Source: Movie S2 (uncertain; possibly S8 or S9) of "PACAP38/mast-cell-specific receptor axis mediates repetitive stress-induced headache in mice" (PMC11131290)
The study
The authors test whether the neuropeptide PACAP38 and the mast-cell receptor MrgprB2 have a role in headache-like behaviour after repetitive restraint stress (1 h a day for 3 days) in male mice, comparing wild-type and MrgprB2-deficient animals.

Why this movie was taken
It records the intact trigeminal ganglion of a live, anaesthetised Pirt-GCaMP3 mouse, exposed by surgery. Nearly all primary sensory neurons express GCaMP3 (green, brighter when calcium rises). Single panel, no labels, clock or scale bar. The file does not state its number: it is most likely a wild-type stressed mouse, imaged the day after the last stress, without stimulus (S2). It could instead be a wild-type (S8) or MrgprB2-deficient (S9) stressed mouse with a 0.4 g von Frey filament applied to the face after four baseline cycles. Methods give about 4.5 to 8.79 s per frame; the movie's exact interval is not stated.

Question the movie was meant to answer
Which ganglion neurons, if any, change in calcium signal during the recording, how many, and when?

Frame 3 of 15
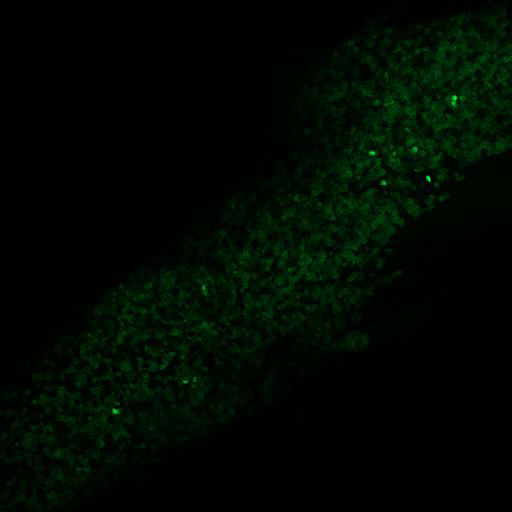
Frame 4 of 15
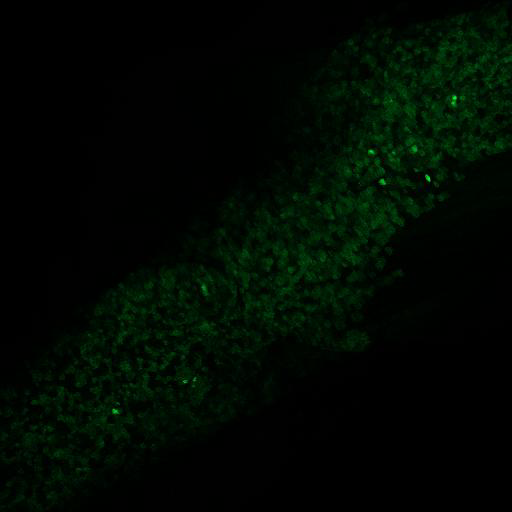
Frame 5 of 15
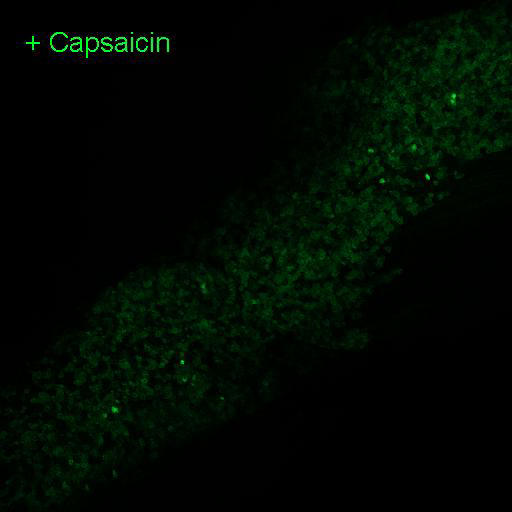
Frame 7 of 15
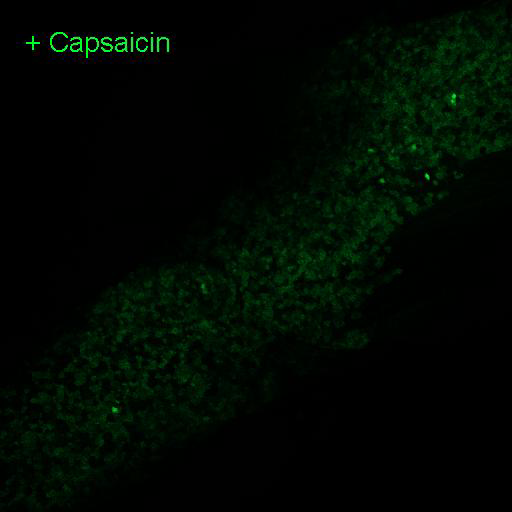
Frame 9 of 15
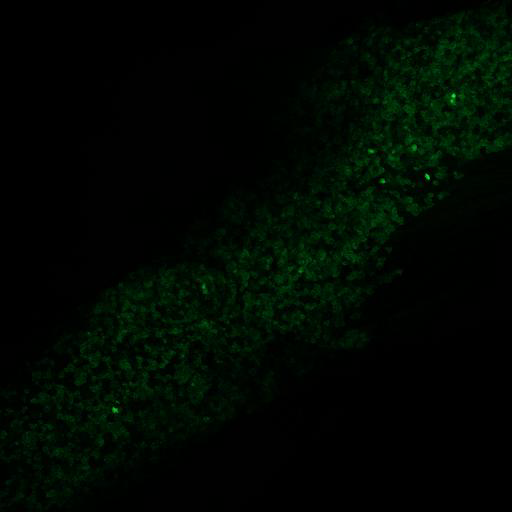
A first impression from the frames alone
Capsaicin coincides with a one-frame synchronous burst in about nine small spots, all in one half of the ganglion. Seen: about nine spots brighten together in the first labelled frame. The brightest rises about fourfold and loses nearly all of its rise by frame 7, although the label stays on through frame 8. No other frame gains more than one to three. Known: TRPV1 opening by capsaicin fires nociceptors, and the trigeminal ganglion is arranged by facial territory. Inference: a shared peripheral field or branch was driven briefly, followed by desensitisation or loss of drive. The touch of applying the drug, or the tissue movement in the same frame, could also contribute. About four spots lie in fairly steady tissue.

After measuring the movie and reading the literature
Capsaicin briefly lights face-pain neurons in one region
When capsaicin is marked as given, about nine nerve cells in one part of a live mouse's trigeminal ganglion brighten in the same frame and are mostly dim one or two frames later; the paper counts this kind of response.

The tests that would settle cause (vehicle injection, TRPV1 block, tracing, the depth stack) cannot be run on these files. So this report confirms what is seen and leaves the cause inferred.

The movie carries "+ Capsaicin" in frames 5 to 8, so it is one of the paper's capsaicin recordings. Nine spots appear in frame 5, against zero to three in any other frame; nine rise above both neighbouring frames and none falls below both. All nine lie in the lower-left 43% of the ganglion. The brightest rises 3.6-fold, then 1.8- and 1.2-fold; most others are at base by frame 6.

The tissue jumps 1.9 pixels in that frame. Motion is a poor explanation for most spots, because the tissue stays moved while they vanish and some fade gradually. It may explain a few faint spots at the far edge.

Several measurements limit the claim. Nine at once is not unique to capsaicin: 5 of 396 unstimulated frames reach nine or more, although four coincide with brightness steps and the spots are weaker and lie over a wider range. The one other capsaicin movie, MOESM8, gains 4, 8 and 7 spots in frames 5 to 7, with 6 already in frame 4. It repeats the tendency to the lower-left end (14 of 19) but not the single-frame timing. The filament movie shows 3 and 0 under its label, but 6 in some later frames. MOESM10 is pixel-identical to the main movie, so it adds nothing and the animal's group is uncertain.

The best reading is ordinary: injection into one facial territory fires neurons in the matching part of the ganglion. The figures mark V1 and V2 at lower left, and the Methods inject a chosen branch after four baseline cycles. Fig. 4c and 4e plot such counts, and nine is within their range. That V1 was injected here is inferred. Desensitisation is not shown, since spontaneous transients are often as brief. Injection pressure remains possible.

The paper plots counts, not a capsaicin time course or map. Topography and patterned chemical responses in the trigeminal ganglion are described in rats (PMC3792369). What is left is the timing in one recording, at an interval of several seconds per frame, and the second capsaicin movie does not repeat it. The observation is confirmed, the interpretation partly supported, and the result is what the experiment was designed to count.

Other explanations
1. Injection pressure (mechanical drive), about 20%. FOR: same frame as a tissue jump; some spots last one frame. AGAINST: needle pre-inserted; filament movie has 3 and 0 spots under its label, though a filament is a weak stand-in for an injection. It may add to capsaicin.
2. Motion or focus change, about 15% for most of the burst, higher for faint edge spots. FOR: shift and distortion, block (64,448). AGAINST: 9 up and 0 down; tissue stays moved while spots vanish; graded fading. A depth change lasting one frame cannot be excluded without the stack.
3. Chance cluster of spontaneous firing, about 5%. FOR: 5 of 396 unstimulated frames reach 9 or more, one without a brightness step. AGAINST: about 1% of frames, whereas this one falls on the first labelled frame; those five spread over a wider range of the axis (0.13-0.99 overall) and mostly exceed neighbours by only 10-16 levels, against 7 of 9 above 20 here.
4. Compression or display artefact, below 5%. FOR: block edges; brightness steps give false counts in long movies. AGAINST: mean ganglion brightness falls, not rises, at frame 5 (20.3 to 18.5); spots are cell-like.

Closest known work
Nearest: PMC11131290 (source, opened): same preparation, stimulus and readout (number of capsaicin-activated neurons by region). Left over: only the timing and map in this one recording.
PMC3792369 (passages opened): rat TG in vivo voltage imaging; nasal chemicals give patterned responses with stimulus-specific latencies; V1/V2/V3 somata are topographic. Differs in species, dye, stimulus, and no single cells.
PMC4304368 (opened): Pirt-GCaMP3 TG explants; names intact somatotopy as an advantage; no live TG capsaicin movie.
PMC7961361 (abstract only): capsaicin-excited neurons in pirt-GCaMP3 DRG explants. PMC3943838 could not be opened.

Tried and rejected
Corrected from the first version: I had said unstimulated movies never exceed six one-frame spots. That holds only for the call-23 criterion (loss two frames later). The both-neighbours test finds 9-13 in 5 of 396 frames.
Corrected: the 15 gains in frame 14 of MOESM15 were called not transient, but that frame could not be scored by the first test; the second test gives 6 up.
Flow-warped single-frame gain with 5-px tolerance gave 16 in frame 5, partly false because warping failed in the upper half. The flow-based test gave 10 spots (threshold 10) or 11 (threshold 8), including (370,150) and, at 8, (313,190) in the other half; (370,150) persists and sits beside a shifted cell, and neither survives the rigid-shift test.
Gains of 47-77 in the long movies include steps in display brightness and are not bursts.
MOESM10, opened as a possible knockout control, equals the main movie in 15 of 15 frames: duplicated upload or hosting/decoding duplicate; the animal's group is not established.

